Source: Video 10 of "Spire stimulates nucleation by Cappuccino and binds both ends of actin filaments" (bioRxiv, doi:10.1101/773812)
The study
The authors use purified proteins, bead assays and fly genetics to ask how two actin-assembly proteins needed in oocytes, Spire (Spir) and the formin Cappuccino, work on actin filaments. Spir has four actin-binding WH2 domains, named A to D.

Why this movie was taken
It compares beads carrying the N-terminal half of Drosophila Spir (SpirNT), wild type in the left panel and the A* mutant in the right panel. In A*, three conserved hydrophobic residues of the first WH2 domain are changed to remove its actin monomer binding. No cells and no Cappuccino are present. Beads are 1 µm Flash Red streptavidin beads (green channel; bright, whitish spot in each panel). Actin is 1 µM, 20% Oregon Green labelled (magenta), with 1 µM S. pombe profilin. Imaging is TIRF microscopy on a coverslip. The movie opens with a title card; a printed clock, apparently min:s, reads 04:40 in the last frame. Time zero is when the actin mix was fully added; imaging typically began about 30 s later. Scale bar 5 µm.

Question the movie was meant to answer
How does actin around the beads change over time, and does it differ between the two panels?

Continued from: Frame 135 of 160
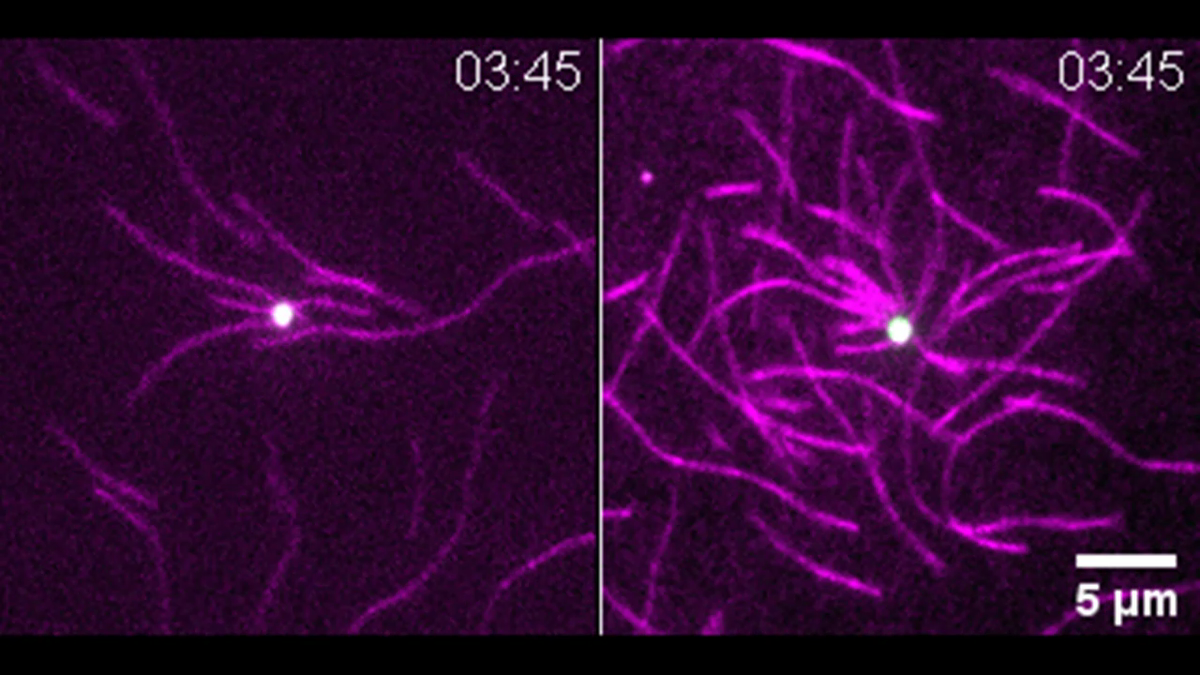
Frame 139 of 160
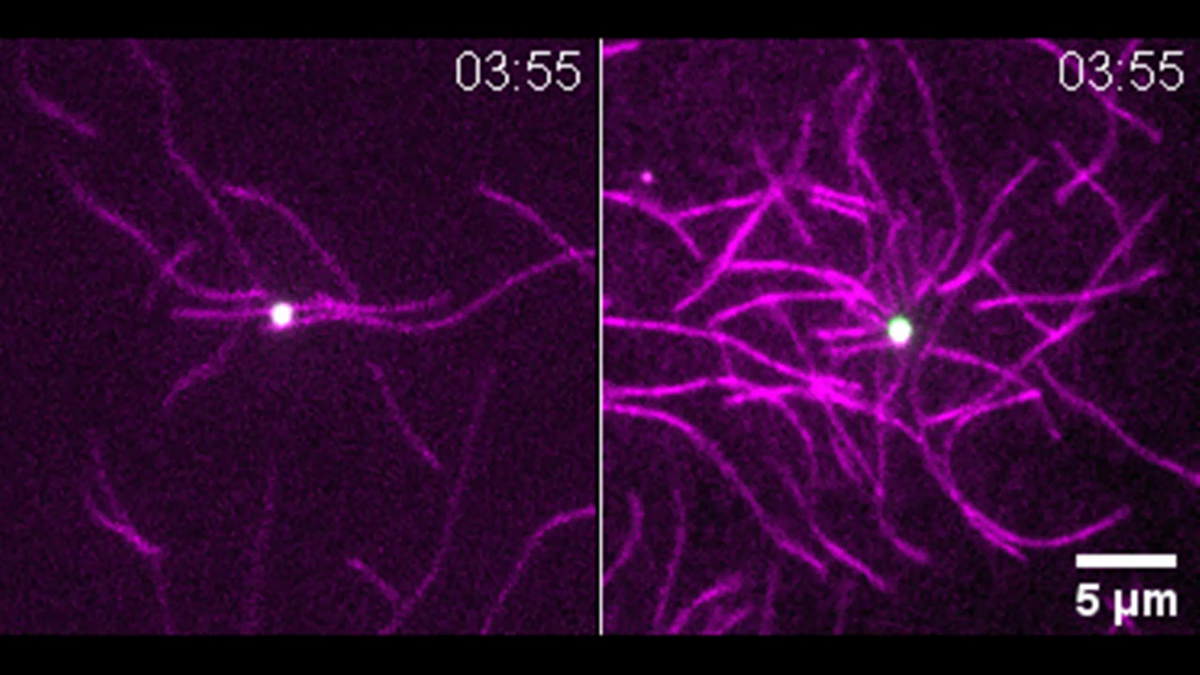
Filament arms already made by the A* bead are swinging, pairing and separating while the bead keeps hold of their inner ends. The tuft of 2-3 µm stubs is replaced at 03:50 by a thick cable about 9 µm long, which by 03:55 has opened into two curved arms of similar length that still converge on the bead. Growth could add only about 0.3 µm in 5 s, so this supports reading the stubs as parts of older arms entering the TIRF layer. No crosslinker is listed, so the brief pairing is probably crowding or overlap.

Wild-type filaments gather on both sides of the bead into a narrow, nearly parallel array by 03:55. The long filament closes its small gap and rejoins the others at the bead, consistent with repeated weak capture, though crowding could also align them. The lower arm now seems to end about 2 µm short of the bead, through release or lifting out of the TIRF layer. New nucleation is not evident.

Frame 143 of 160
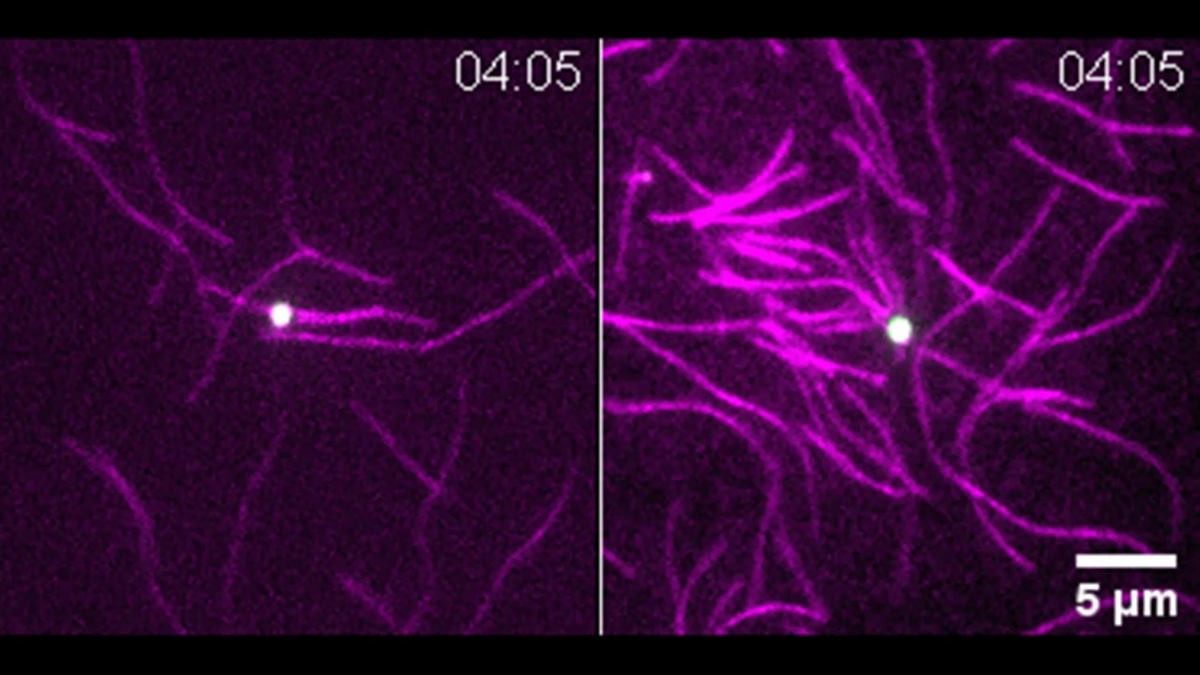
Filaments at both beads are mostly rearranging, since growth could add only about 0.6 µm in 10 s. Around A*, arms on the side facing wild type gather into a thick, parallel sheaf at 04:00 and splay into separate curved arms by 04:05, with several inner ends still meeting at the bead. That reversal argues against stable crosslinking. Crowding is more likely, perhaps helped by a crowding agent, which such assays often contain. On the opposite side, few arms now clearly reach the bead, and one bright filament ends about 4 µm away. Release is possible there, as is lifting out of the TIRF layer. A crossed cluster also lies several micrometres from the bead, its origin unresolved.

Wild-type SpirNT keeps a few arms, but the narrow array opens. The long filament now passes about 1 µm to one side of the bead, and the former lower arm appears to run past it, apparently overlapping another filament. This supports weak, reversible contact, without showing whether ends or sides are bound. Neither bead shows clear new nucleation.

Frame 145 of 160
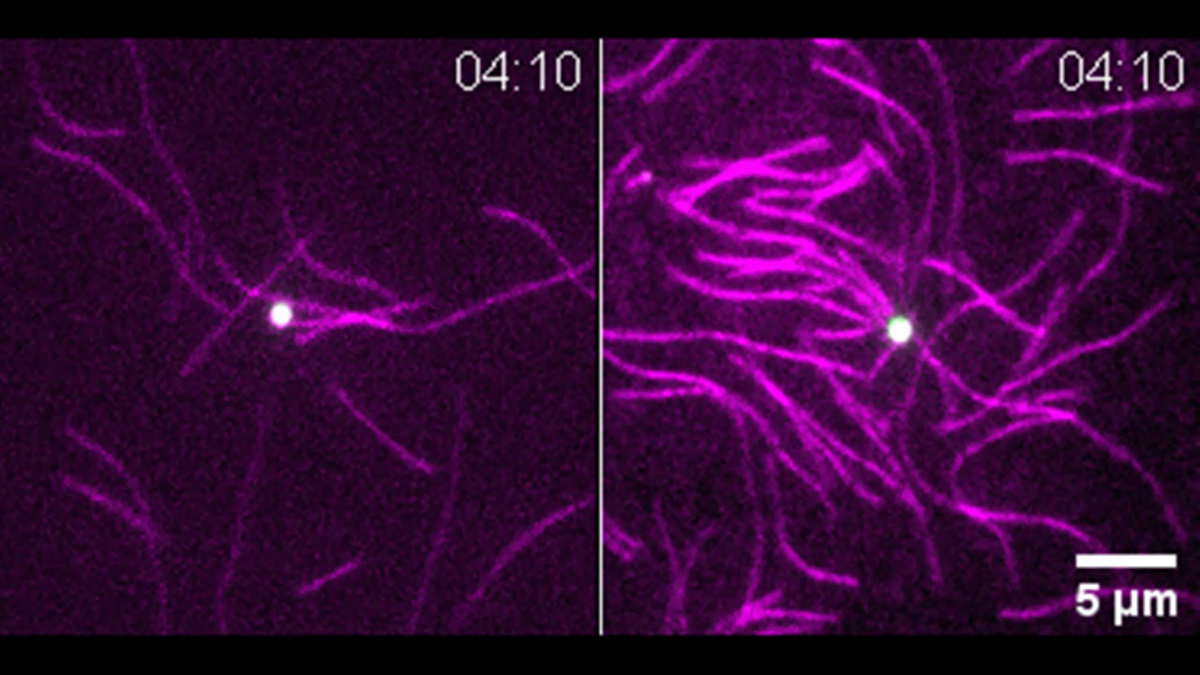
The A* bead is still a firm hub whose flexible arms are rearranging rather than growing, since 5 s adds only about 0.3 µm. On the side facing wild type, the fan becomes clearer, with at least six arms converging on the bead. The crossed cluster I could not place now seems linked to this fan: a strand runs from near the bead to about 12 µm away, where it meets filaments that double back in sharp hairpins. These could be folded outer ends of arms, but actin is stiff over several micrometres, so overlapping or crossing filaments may be likelier. The firm inner ends contrast with the mobile outer ones, as expected for tethering at one end without domain A.

At the wild-type bead, the long filament swings back close to the bead and crosses a neighbour just beyond it, again suggesting loose contact. Another filament passes about 1 µm away, apparently unattached. Neither bead shows new nucleation.

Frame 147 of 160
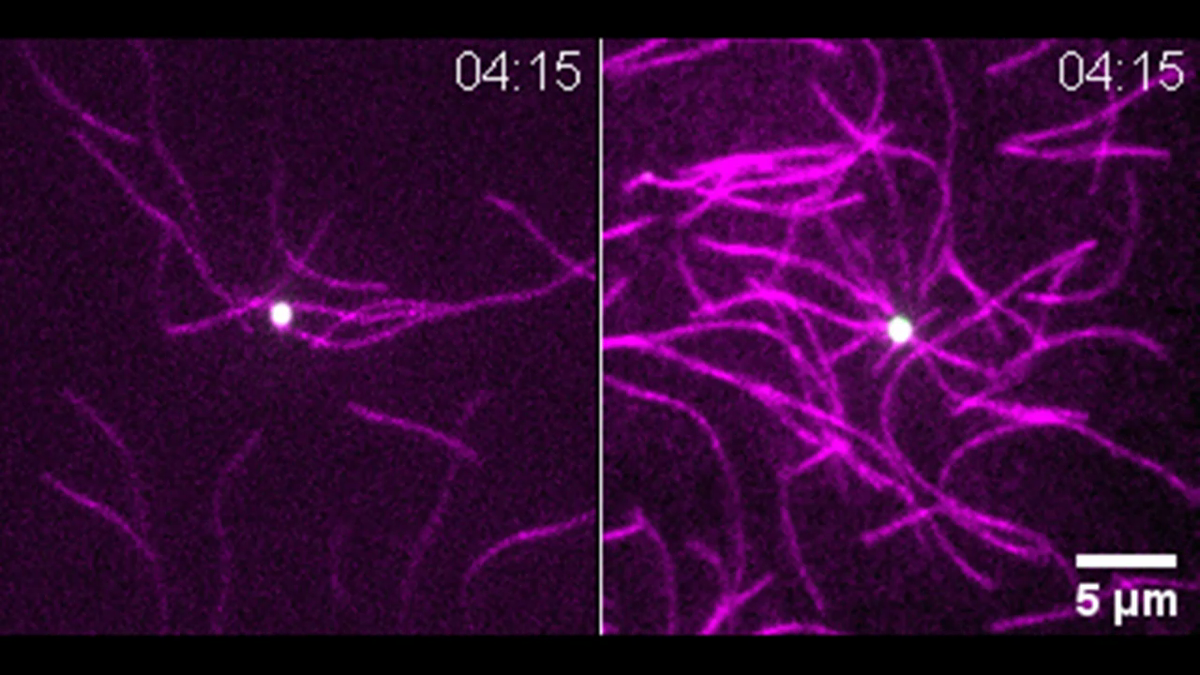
The A* bead's outer filament network has reorganised within 5 s, far too fast for growth (about 0.3 µm). The hairpin-like cluster opens into a nearly parallel sheaf about 10 µm from the bead, so overlapping filaments now look likelier than folded arms. The fan facing wild type thins to a few bright arms, and only faint strands run from the bead toward the sheaf. Some arms may have been released into it. Alternatively, their inner parts may have lifted out of the TIRF layer, which is plausible because a 1 µm bead can hold filaments above that layer. The remaining arms still converge on the bead, so anchoring without domain A persists, although how many arms it still holds is uncertain.

At the wild-type bead, the filament that had crossed beside it swings to meet its edge, while strands on the opposite side bow apart and rejoin several micrometres away. This fits loose, reversible holding or crowding. Neither bead shows clear new nucleation.

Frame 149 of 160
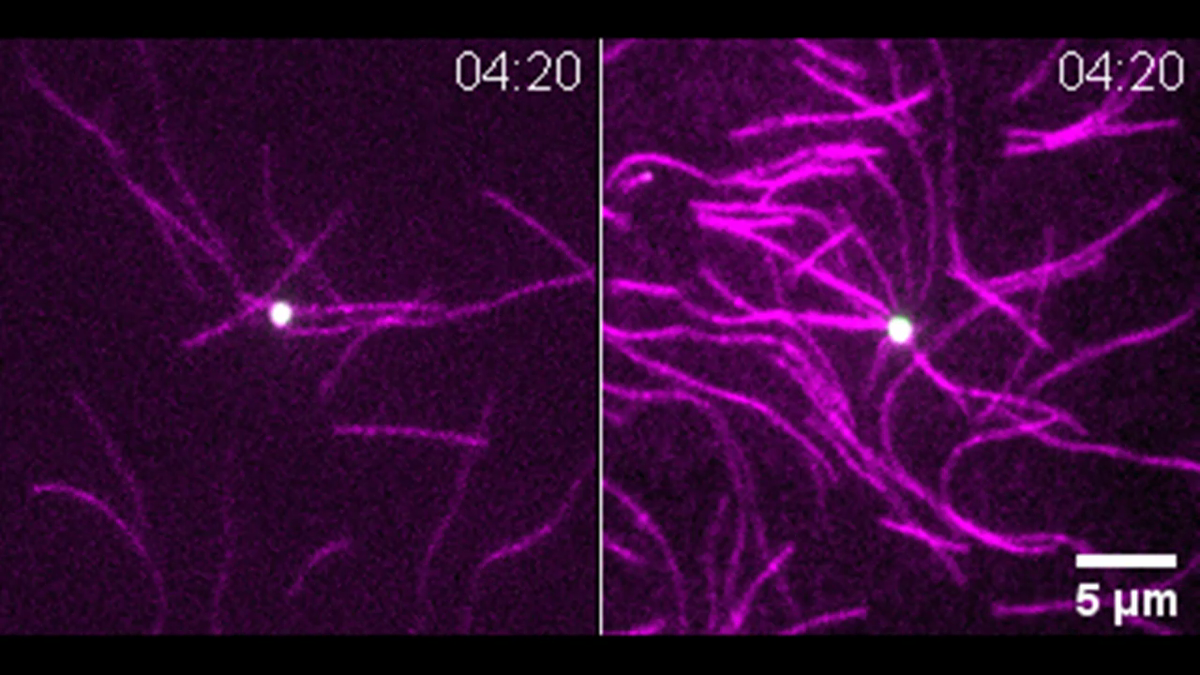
The A* bead probably still holds many of the arms I thought might have been released. The outer sheaf breaks into separate bright pieces within 5 s, and at least two of them can now be followed back to the bead through fainter, smoothly curved strands. Arms that are dim near the bead and bright farther out fit filaments descending from the 1 µm bead into the TIRF layer, so lifting explains last frame's thinned fan better than detachment, although chance overlap remains possible. Two thick arms of about 9 and 12 µm also reappear on the side facing wild type. They are probably older filaments swinging together, since growth adds only about 0.3 µm.

At the wild-type bead, the bowed strands close into a nearly parallel pair while one piece diverges. Opposite them, two segments line up into what may be one bent filament passing close beside the bead, consistent with loose side contact or crowding. Neither bead shows clear new nucleation.

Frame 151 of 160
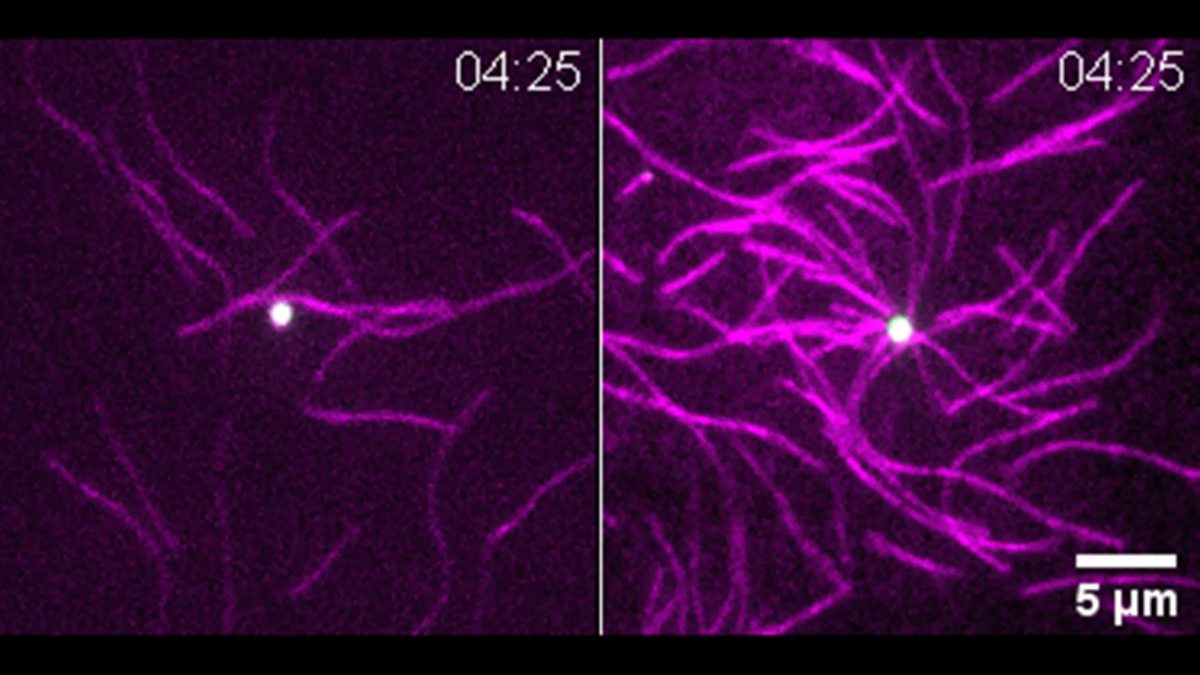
The A* bead is still holding a large set of filaments, because its radial fan fills back in within 5 s, while growth could add only about 0.3 µm. Where two thick arms dominated, many separate arms now converge, including 2-4 µm stubs on the side facing wild type and a clearer arm on the opposite side. That strengthens the view that arms dim by lifting out of the TIRF layer and return, and that the thick arms were transient groupings. Recapture of loose filaments could contribute, but so many returning at once makes it unlikely to explain everything.

Wild-type SpirNT has a looser set of contacts. A bright strand about 14 µm long now arcs past one edge of the bead with no end there, suggesting side contact, crowding or overlapping filaments. One strand that pointed toward the bead now ends about 4 µm away, and the lower of the paired strands no longer reaches it. These changes fit reversible holding; neither bead shows clear new nucleation.

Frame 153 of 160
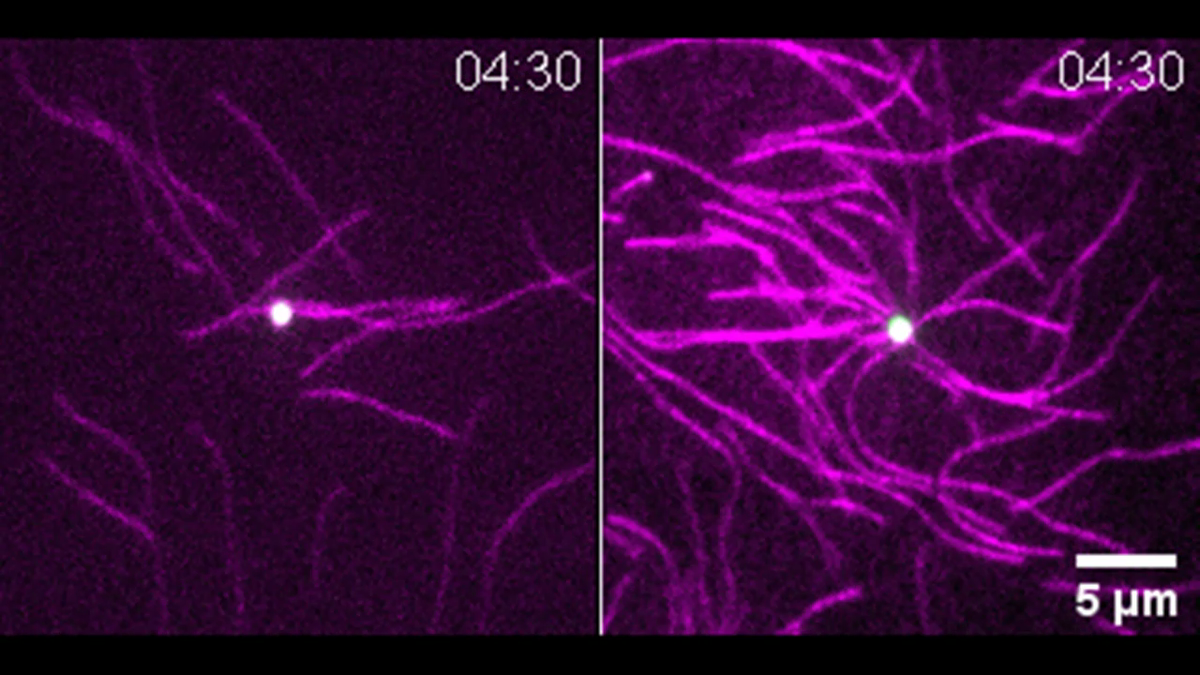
The A* bead keeps its filaments tethered while their outer lengths swing and regroup, since 5 s of growth adds only about 0.3 µm. On the side facing wild type, the 2-4 µm stubs give way to longer strands, including a thick arm of about 12 µm, again suggesting that the stubs were visible parts of older arms. On the opposite side, the sharp V-shaped strand near the bead disappears and a smoothly curved pair takes its place, joining several micrometres out. The V was therefore probably two overlapping filaments. Several arms there clearly reach the bead, so its hold is not confined to one side.

At the wild-type bead, the strand that arced past without an end now appears as a bright 8-9 µm arm meeting the bead, with a separate piece opposite. My single side-held strand was therefore probably overlapping filaments, and whether SpirNT holds ends or sides remains open. A neighbour still ends about 3 µm away. Neither bead shows clear new nucleation.

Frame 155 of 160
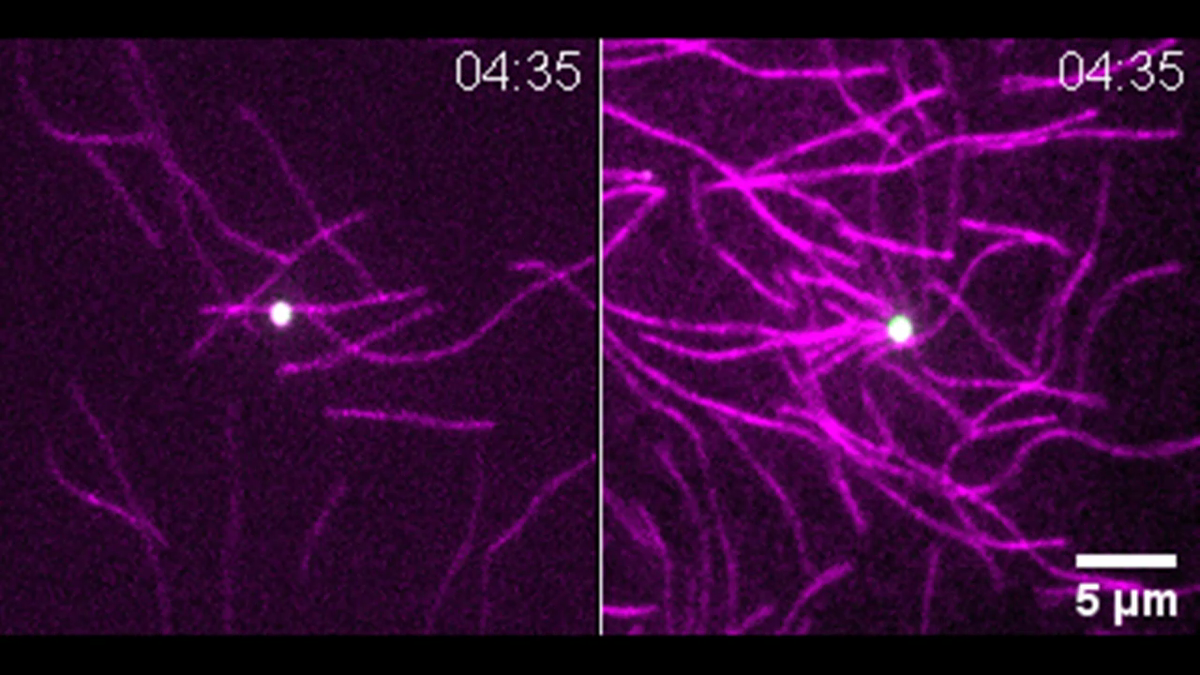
The A* bead keeps its tethered fan while the arms come apart again, since growth adds only about 0.3 µm in 5 s. On the side facing wild type, the thick 12 µm arm opens into two curved strands that run together for the last 5 µm or so to the bead. This supports transient pairing rather than stable bundling. On the opposite side, the curved pair that met the bead is replaced by strands that mostly cross or stop a few micrometres short. Lifting out of the TIRF layer or release could explain this, so the hold there is less certain than I suggested.

The bright wild-type arm also opens into separate filaments. One nearly straight strand about 11 µm long now crosses the bead, with arms on both sides, while the long filament's near end lies roughly 2 µm away. Loose side contact is therefore plausible again, though two aligned filaments would look the same. Neither bead shows clear new nucleation.

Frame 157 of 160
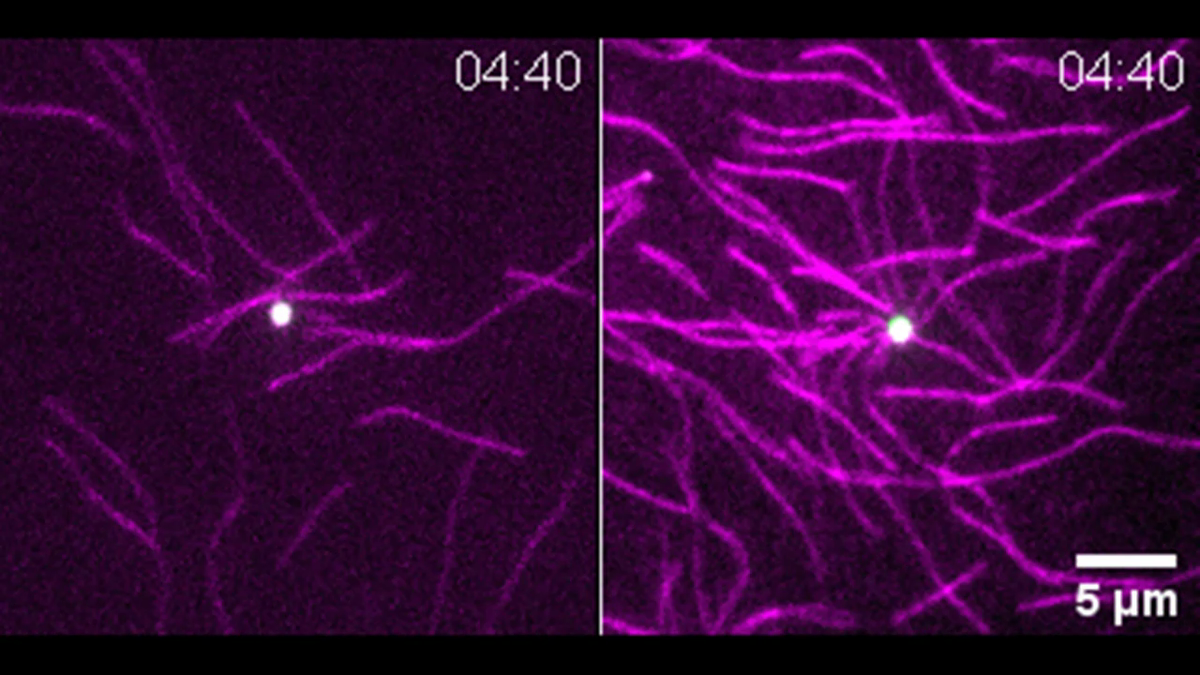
The A* bead still seems to anchor filaments all the way round, so I was too cautious last time about its far side. Within 5 s, a curved arm and a lower strand again meet the bead there, and several faint strands converge on it from the distant sheaf about 10 µm away. Strands dim near the bead and bright farther out again fit arms descending into the TIRF layer. A tapered arm of about 12 µm also joins the hub, swung in or recaptured, since growth adds only about 0.3 µm.

At the wild-type bead, the strand that crossed it now arcs past its edge with no end there, while the long filament still stops about 1.5 µm away. Loose side contact fits, but so does overlap.

By this last time point, A* has made many filaments and still carries about ten arms, as it did at 01:10, whereas wild type carries few. A constant number does not show that the same filaments stayed: no A* arm could be followed throughout, and the field is now so crowded that some arms are only passing. Longer retention by A* is therefore not shown. Domain A is dispensable for nucleation here. That it normally restrains barbed-end growth remains a guess, since there is one bead of each and Spir loading is unknown.

